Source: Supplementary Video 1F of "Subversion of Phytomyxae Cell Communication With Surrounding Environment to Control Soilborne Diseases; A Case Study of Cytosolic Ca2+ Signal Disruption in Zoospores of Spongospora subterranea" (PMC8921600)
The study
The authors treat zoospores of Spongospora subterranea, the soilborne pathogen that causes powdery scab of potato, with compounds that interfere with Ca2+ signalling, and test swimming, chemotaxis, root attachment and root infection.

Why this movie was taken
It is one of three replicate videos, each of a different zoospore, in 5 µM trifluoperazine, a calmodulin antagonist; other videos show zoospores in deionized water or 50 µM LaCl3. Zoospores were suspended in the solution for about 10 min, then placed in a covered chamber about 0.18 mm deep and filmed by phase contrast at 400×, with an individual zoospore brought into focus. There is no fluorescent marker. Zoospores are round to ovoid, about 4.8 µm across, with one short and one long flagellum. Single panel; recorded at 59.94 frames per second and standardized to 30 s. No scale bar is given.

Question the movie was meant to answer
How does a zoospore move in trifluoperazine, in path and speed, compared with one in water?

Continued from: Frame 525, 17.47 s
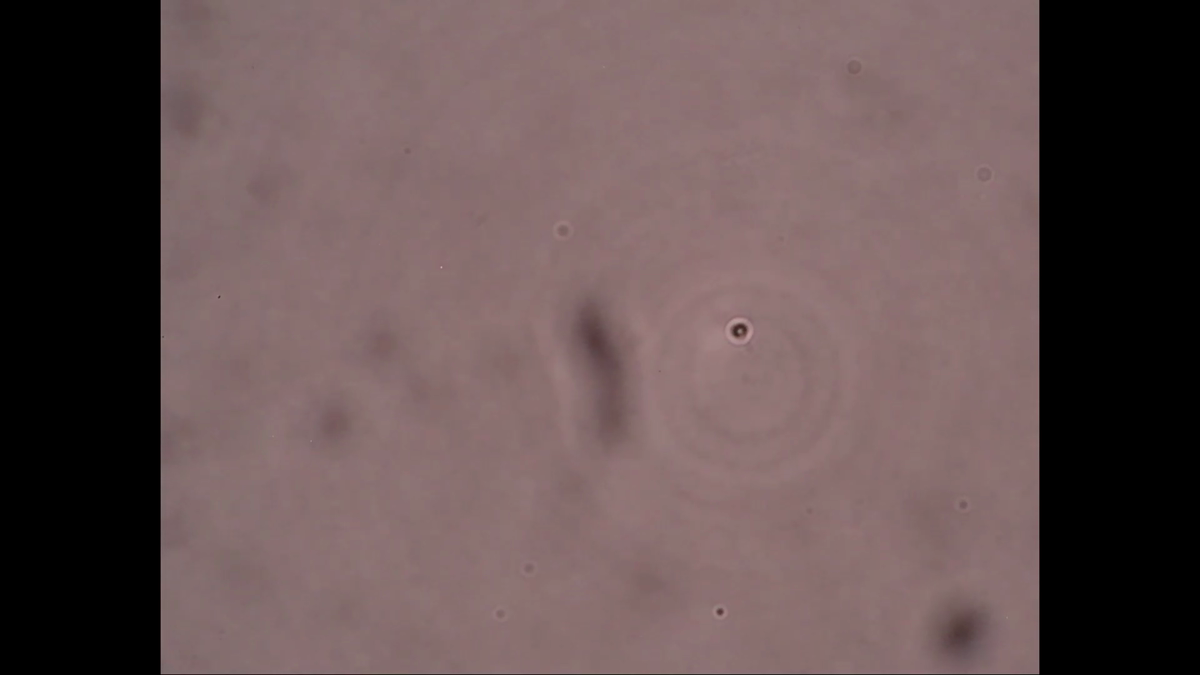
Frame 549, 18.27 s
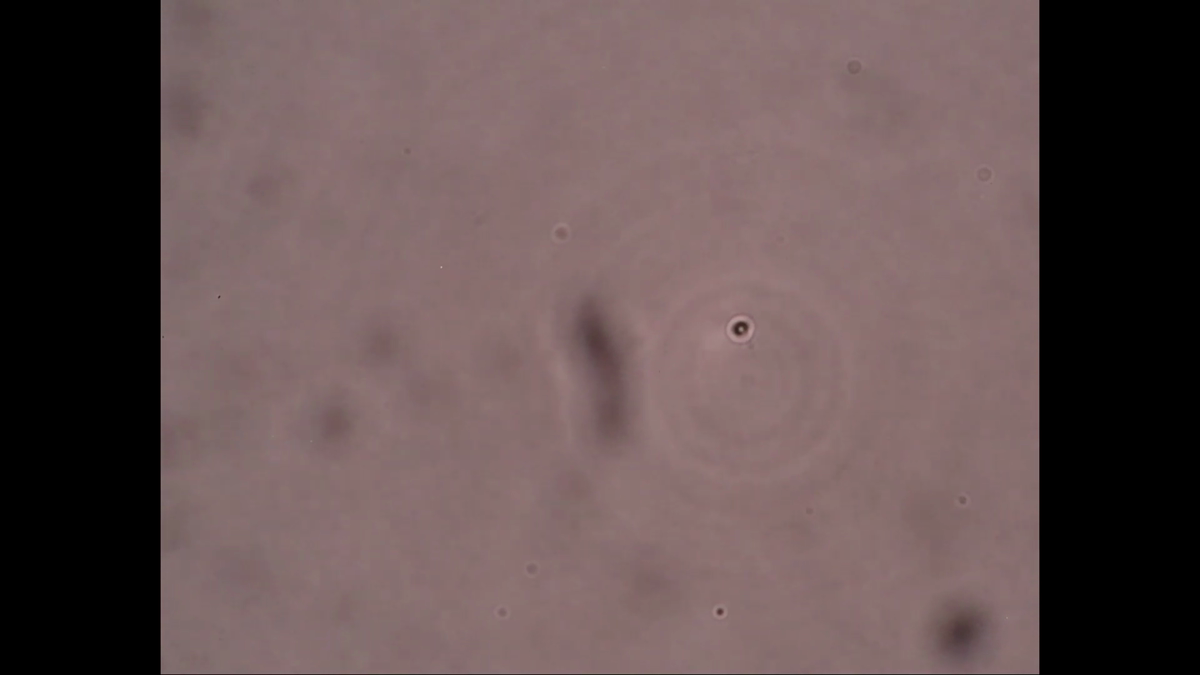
The zoospore remains parked, with no sign that its flagella have restarted, and the pause now approaches 6 s. It shifts only about 0.6 µm in 0.8 s, close to the 0.5 µm expected from Brownian motion, whereas its former circling would have carried it about 5-7 µm along its path. Nearby particles again wander in different directions, so the fluid is not carrying the cell.

The bright centre moves slightly off-centre and the body looks marginally more oval. Passive rotation of roughly 8° or a small focus change could account for this, so it is not evidence of beating. The slight ovality also gives no support for progressive rounding toward encystment, and the intact edge still argues against lysis. Flagella that are stalled or too weak to move the cell remain the likeliest explanation, but whether calmodulin blockade stopped them or the cell is simply resting cannot be judged from this interval.

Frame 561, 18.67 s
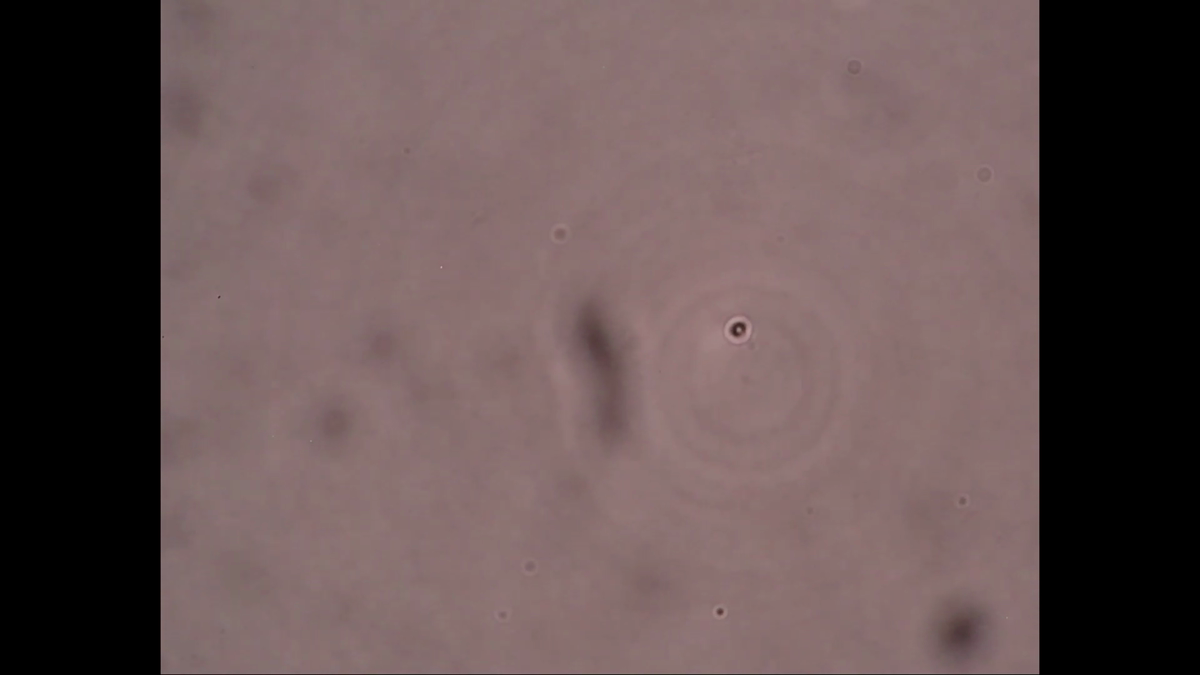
The zoospore is still parked, now for more than 6 s, but it creeps slightly farther than passive jitter usually would. It shifts about 0.8 µm in 0.4 s, roughly twice the typical Brownian step of 0.4 µm, in small increments mostly in one direction, while free particles nearby share no such drift. That is about 2 µm/s, well below its former 6-9 µm/s.

Weak, residual flagellar thrust is possible, so "no sign" of restarting in the 18.27 s note may have been too firm. A chance run of Brownian steps, or measurement error on so small a shift, remains a fair alternative. The direction resembles that of the larger excursion near 17 s, after which the cell moved back to its resting place.

The body and its bright centre barely rotate, so vigorous, uncoordinated beating still looks unlikely. The faint speck remains on the same side, about 7 µm from the cell's centre. The edge stays intact. This short creep cannot show whether calmodulin blockade is holding the flagella back or the cell is resting.

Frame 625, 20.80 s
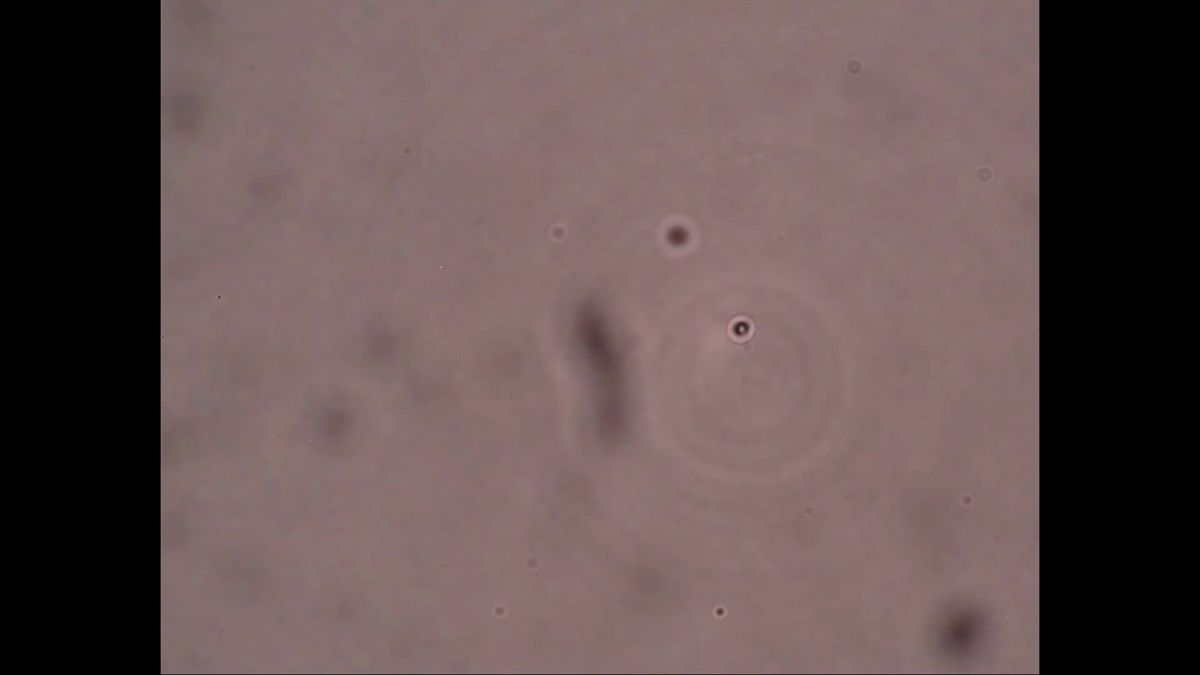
A second flagellate, probably another zoospore by its size and rounded form, swims strongly in the same medium, so drug exposure has not silenced propulsion in every cell. It enters the field at about 18.9 s and covers about 85 µm in 1.8 s, near 50 µm/s, while free particles show no shared drift, ruling out flow. Averaged over a third of a second its speed holds at 45–55 µm/s, close to the roughly 60 µm/s of the zoospore in the first water video. Its gently sinuous course is only slightly longer than the net distance. A helical path seen in projection would fit, as would adjustments of beat or heading.

The parked zoospore, after its small creep, moves back about 1.3 µm by 19.4 s to its resting place and stays there. This is the second such out-and-back movement, as expected if something elastic holds the cell. Its pause now lasts about 9 s. The contrast makes a uniform calmodulin block of flagellar beating unlikely; variable sensitivity, low energy, early encystment or flagellar attachment could explain the difference. The swimmer's drug uptake is unknown.

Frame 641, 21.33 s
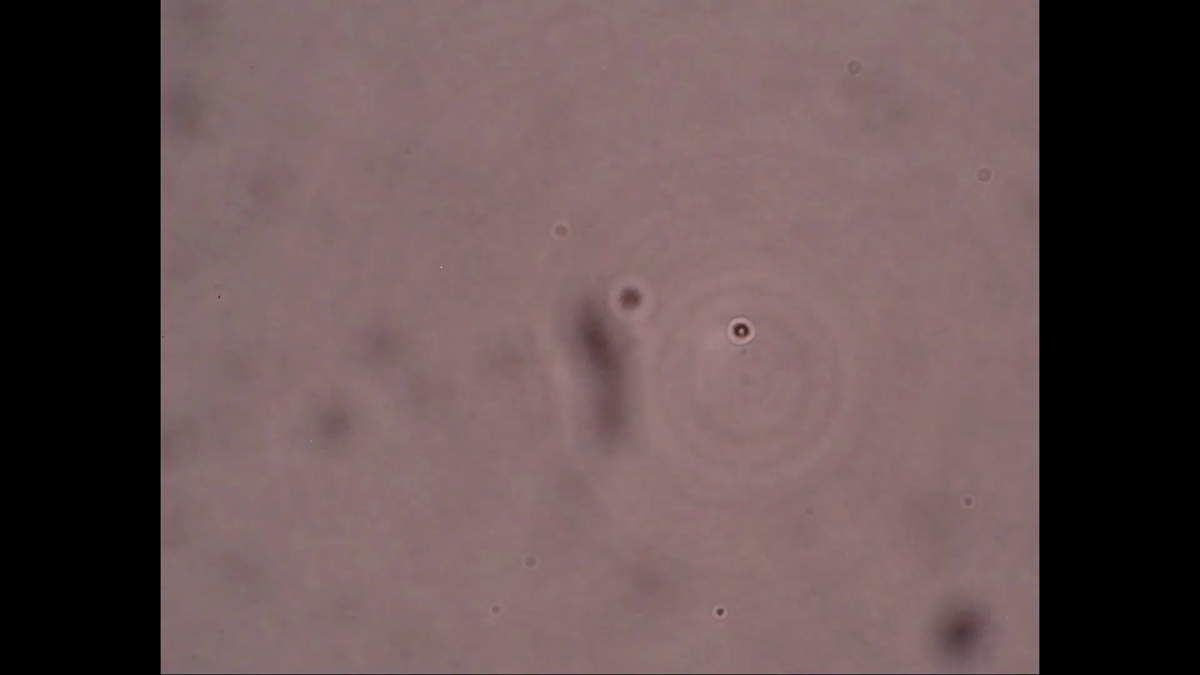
The second flagellate keeps swimming fast and now bends its course, so its flagella supply sustained thrust and some turning in the same drug solution. It covers about 25 µm in 0.53 s, near 46 µm/s, and its heading swings about 30° anticlockwise as viewed, with most of the turn after 21.07 s. Its speed, averaged over a third of a second, stays at 46–51 µm/s through the bend, so it turns without an obvious loss of thrust. A changed balance between the flagella, a more asymmetric beat or a helical course would produce the bend; one short arc cannot show whether Ca2+–calmodulin controls it. The elongated shadow it approaches is probably in the optics, so no contact is taking place.

The parked zoospore shifts only 0.5–0.7 µm, close to Brownian expectation, and barely rotates, so it shows no restart after about 9 s. Its intact edge again argues against lysis.

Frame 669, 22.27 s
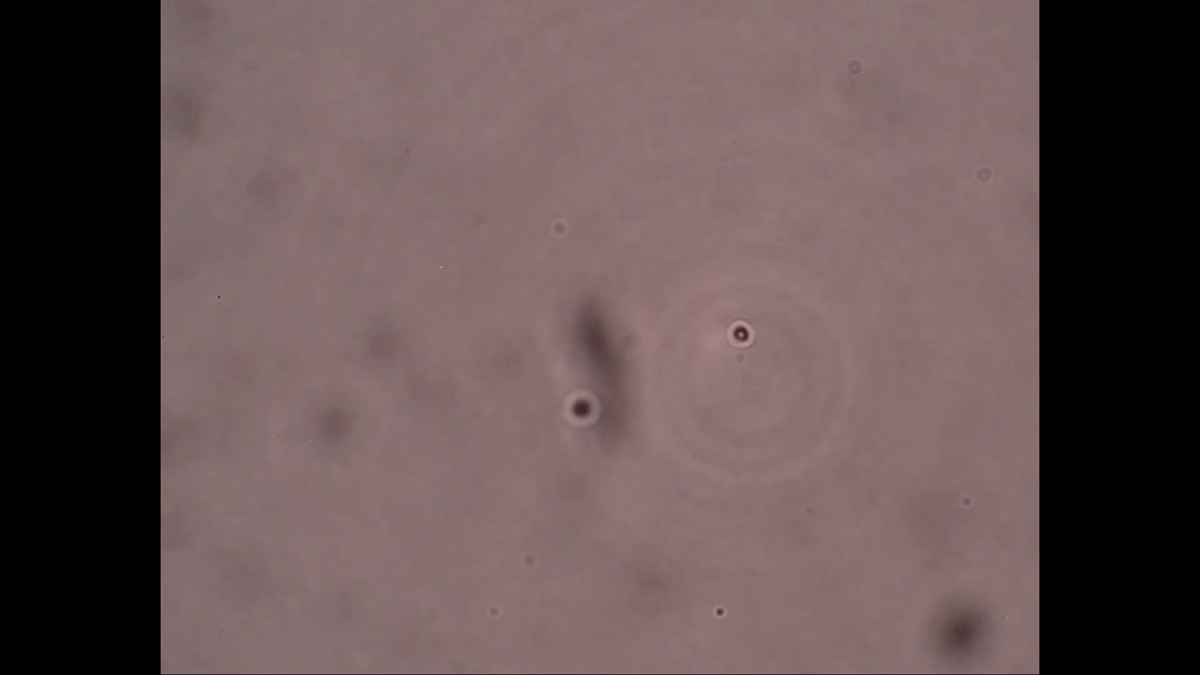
The parked zoospore begins to stir after about 10 s of rest. It jumps about 1.7 µm between 21.53 and 21.67 s, several times the roughly 0.2 µm expected from Brownian motion, then moves back about 1.4 µm sideways by 21.93 s, so it ends only about 1 µm from where it began. Free particles share no such movement, so its flagella have probably started to push again, without yet producing travel. The faint speck is now clear beside it, 7–8 µm from its centre, and has moved slightly clockwise around it.

The second flagellate reverses its sense of turning while still swimming, so its steering is not locked in one direction in this drug solution. It covers about 40 µm in 0.93 s, bending about 40° clockwise as viewed from 21.80 s, opposite to its previous bend, and slows from about 47 to about 30 µm/s. It also becomes darker and sharper, so it is moving through depth toward the focal plane. Alternating bends plus depth change fit a helical path, though active course correction is possible. Its image crosses the elongated shadow, which is probably in the optics, so this is not a collision. Calmodulin blockade remains only one possible cause of the first cell's pause.

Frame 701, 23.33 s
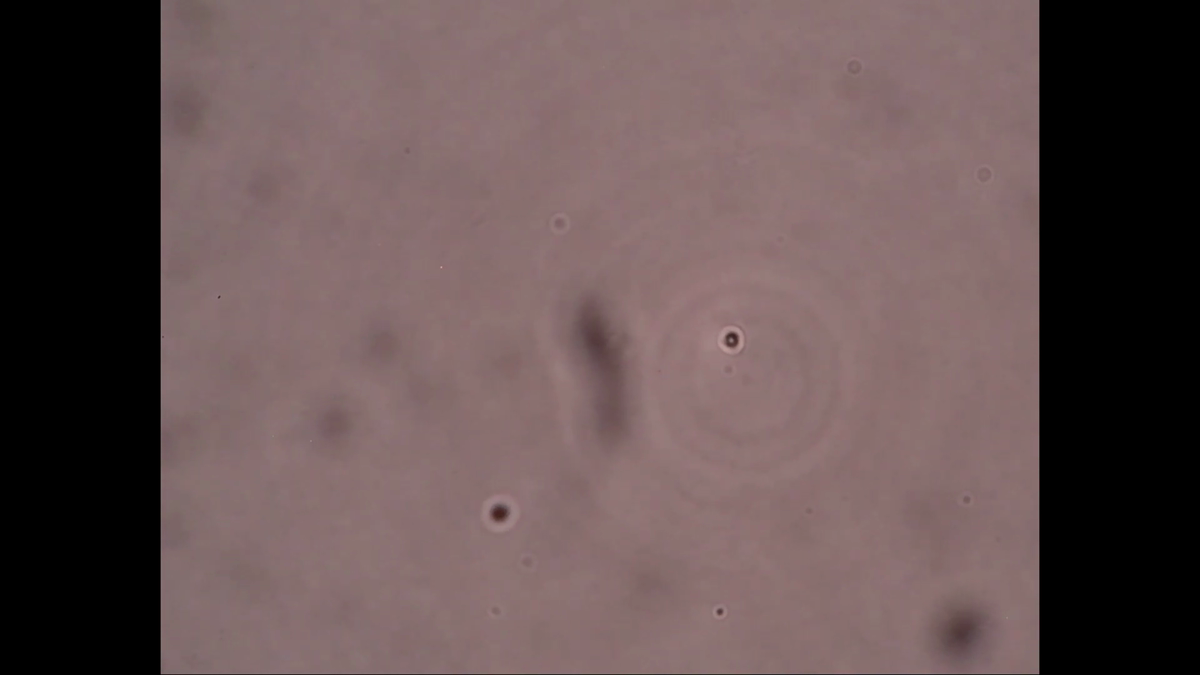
The zoospore turns its renewed stirring into real travel. It moves about 3.6 µm in 1.07 s, several times its Brownian expectation, at a path speed near 5–6 µm/s, close to its earlier circling. A permanent calmodulin block or completed encystment is now unlikely. Its path bends roughly 90° anticlockwise, opposite to its former loops, perhaps because the cell rolled over or changed its beat asymmetry. The speck that has stayed on one side of it since the pause travels with it while its distance from the cell's centre grows from about 8 to 10 µm. A link such as a flagellum is therefore likely, and more distant particles share no drift.

The second flagellate covers about 43 µm, but with one brief stall: from about 22.2 to 22.5 s it manages only about 16 µm/s, then it recovers to 50–55 µm/s by 23 s while broadly keeping its heading. A momentary drop in flagellar beating would fit. The helical explanation weakens, because its focus barely changes during the stall, when swimming through depth should have altered it.

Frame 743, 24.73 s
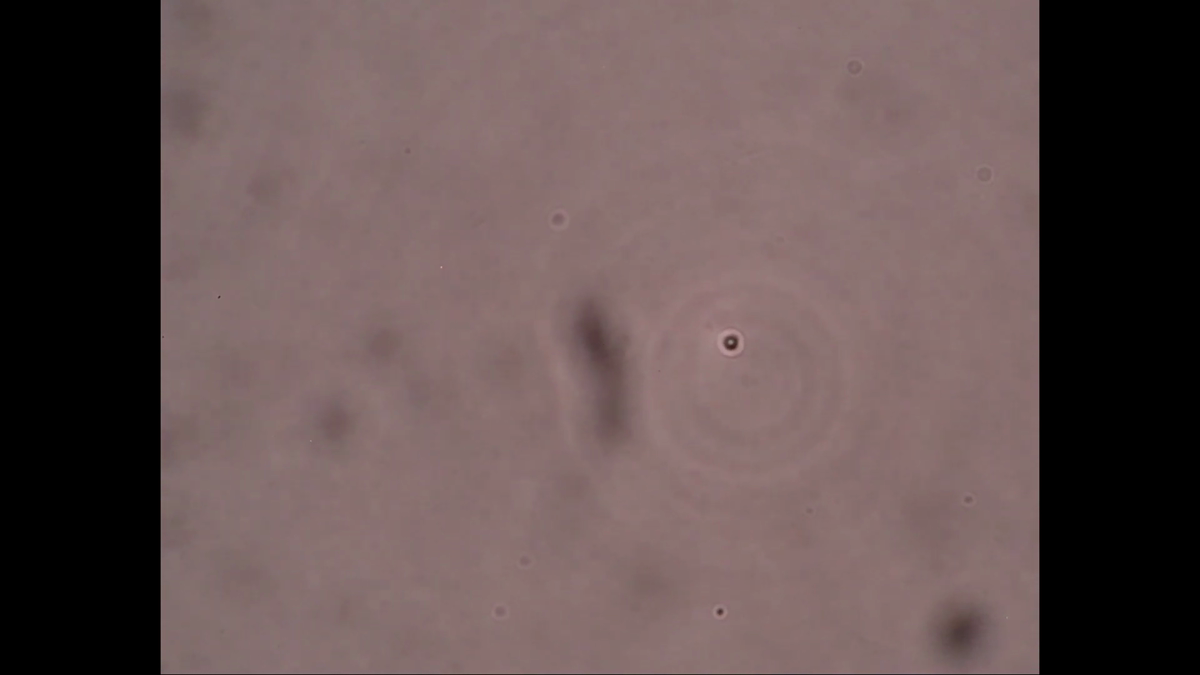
The first zoospore's restart is weak: it pushes in short spurts, of about 1.4 and 1.6 µm per 0.23 s, with creeping between and after them. Each is several times the roughly 0.3 µm expected from Brownian motion, and free particles share no such movement. Yet the cell ends only about 1 µm from its starting point, tracing a small clockwise loop about 2 µm across at a mean of roughly 4 µm/s. This supports recovered, intermittent thrust but not recovered travel, and the 23.33 s hint of reversed turning did not persist. The speck fades but remains visible, swinging more than 100° clockwise around the cell at 8–10 µm from its centre. Something turning with the cell, such as debris on a flagellum or a curled flagellar tip, would do this. Calmodulin blockade or a snagged flagellum could each confine the cell.

The second flagellate covers about 50 µm at a steady 55 µm/s, bends about 25° anticlockwise while staying in broadly similar focus, and leaves the field by about 24.4 s. Its earlier stall was therefore brief. Strong swimming in one cell and confinement in another still argue against a uniform drug effect.

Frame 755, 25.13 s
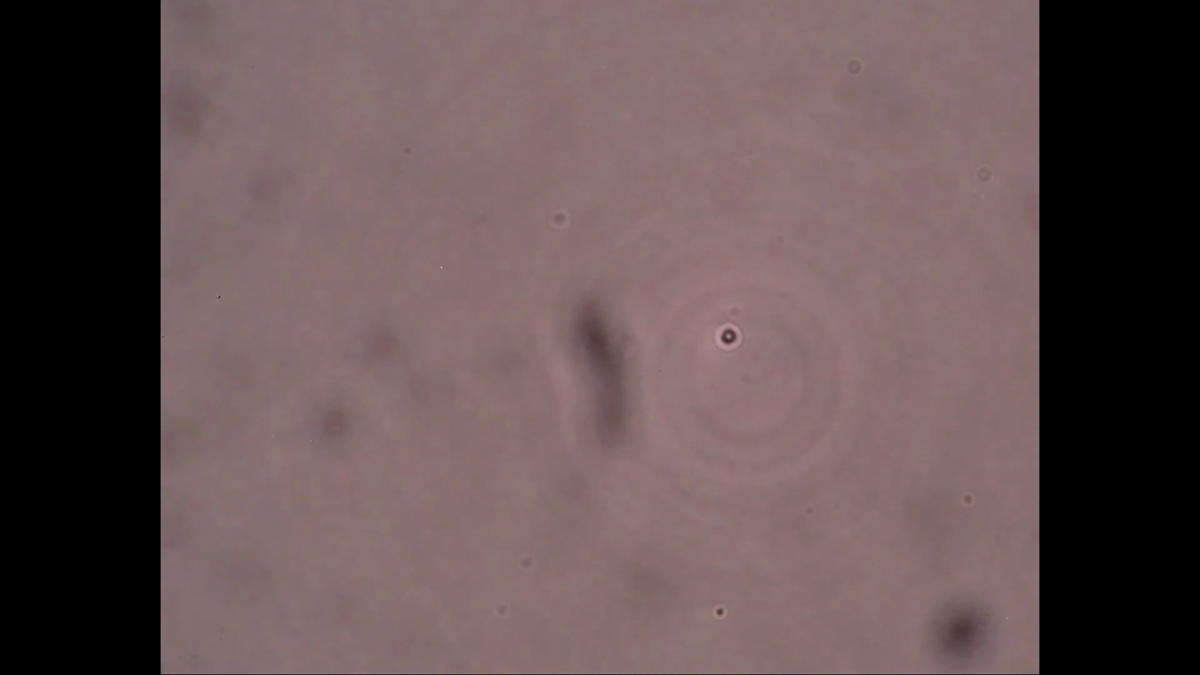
The zoospore gives another brief push, then stalls. It moves about 1.9 µm in the first 0.2 s, then barely shifts for the last 0.2 s. Brownian motion would give only about 0.3 µm in each half, so this is active thrust that still fails to become travel.

The faint speck swings about 60° farther clockwise, as viewed, around the cell while staying roughly 7–9 µm from its centre. It travels about 8 µm in 0.4 s, far beyond the roughly 1 µm expected from Brownian motion, and it keeps turning after the cell stops advancing. It could be debris stuck to a flagellum, a curled flagellar tip, or a free particle swept by flagellar flow. The near-constant distance, and its company with the cell since the pause, favour attachment, and the turning rate is close to that of the earlier 2.5 s loops.

Drag from such a load could help confine the cell, which would weaken calmodulin blockade as the sole explanation; the flagella themselves remain unresolved.

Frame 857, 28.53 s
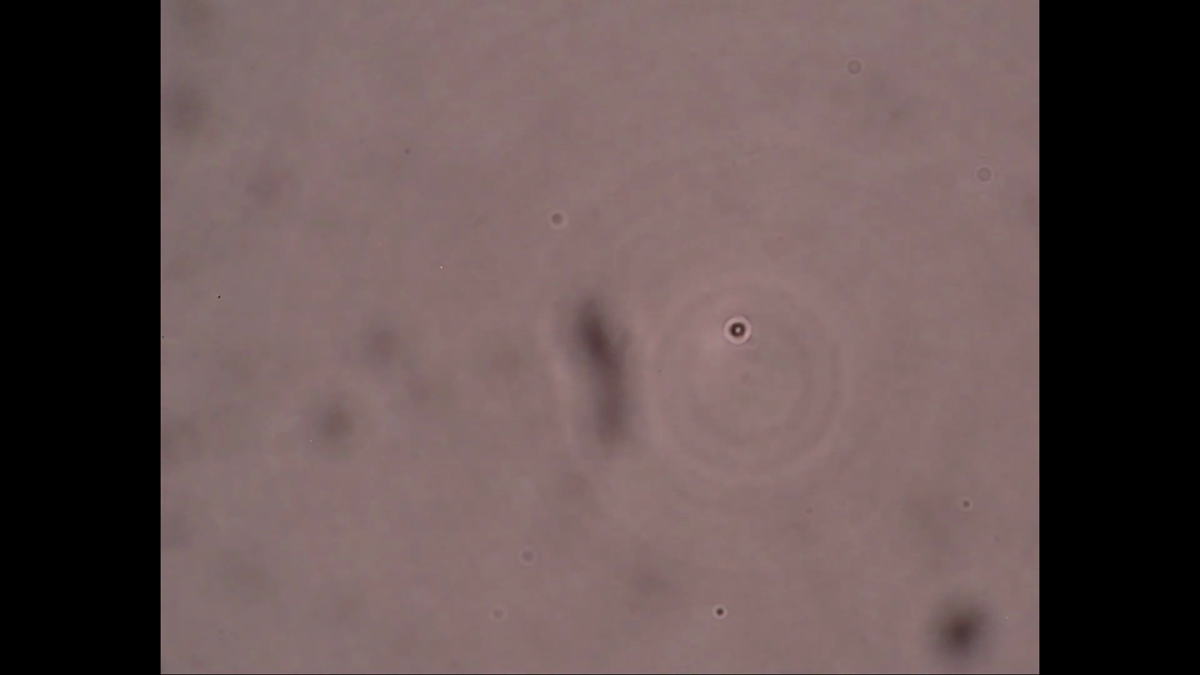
The zoospore has resumed sustained circling, so its flagella have recovered thrust along with their former turning bias. It travels about 16 µm in 3.4 s, in steps of 1.6-3.8 µm per 0.57 s against roughly 0.45 µm expected from Brownian motion, yet ends only about 3.5 µm away. Its clockwise loop, as viewed, is 4-5 µm across and nearly closes after about 2.8 s. The bias has therefore survived the long pause, although the loop is smaller and slower, near 5 µm/s, than before. A fixed beat asymmetry or a flagellar tether would both do this; only the first points to impaired calmodulin control.

The faint speck swings about 100° farther clockwise by 25.70 s, then probably another 60° by 26.27 s, still 7-9 µm away and roughly on the cell's leading side. This fits something turning with the cell, perhaps on a flagellum. It then becomes indistinct while circling continues, so its drag is not clearly what confines the cell, though it may merely have left focus.

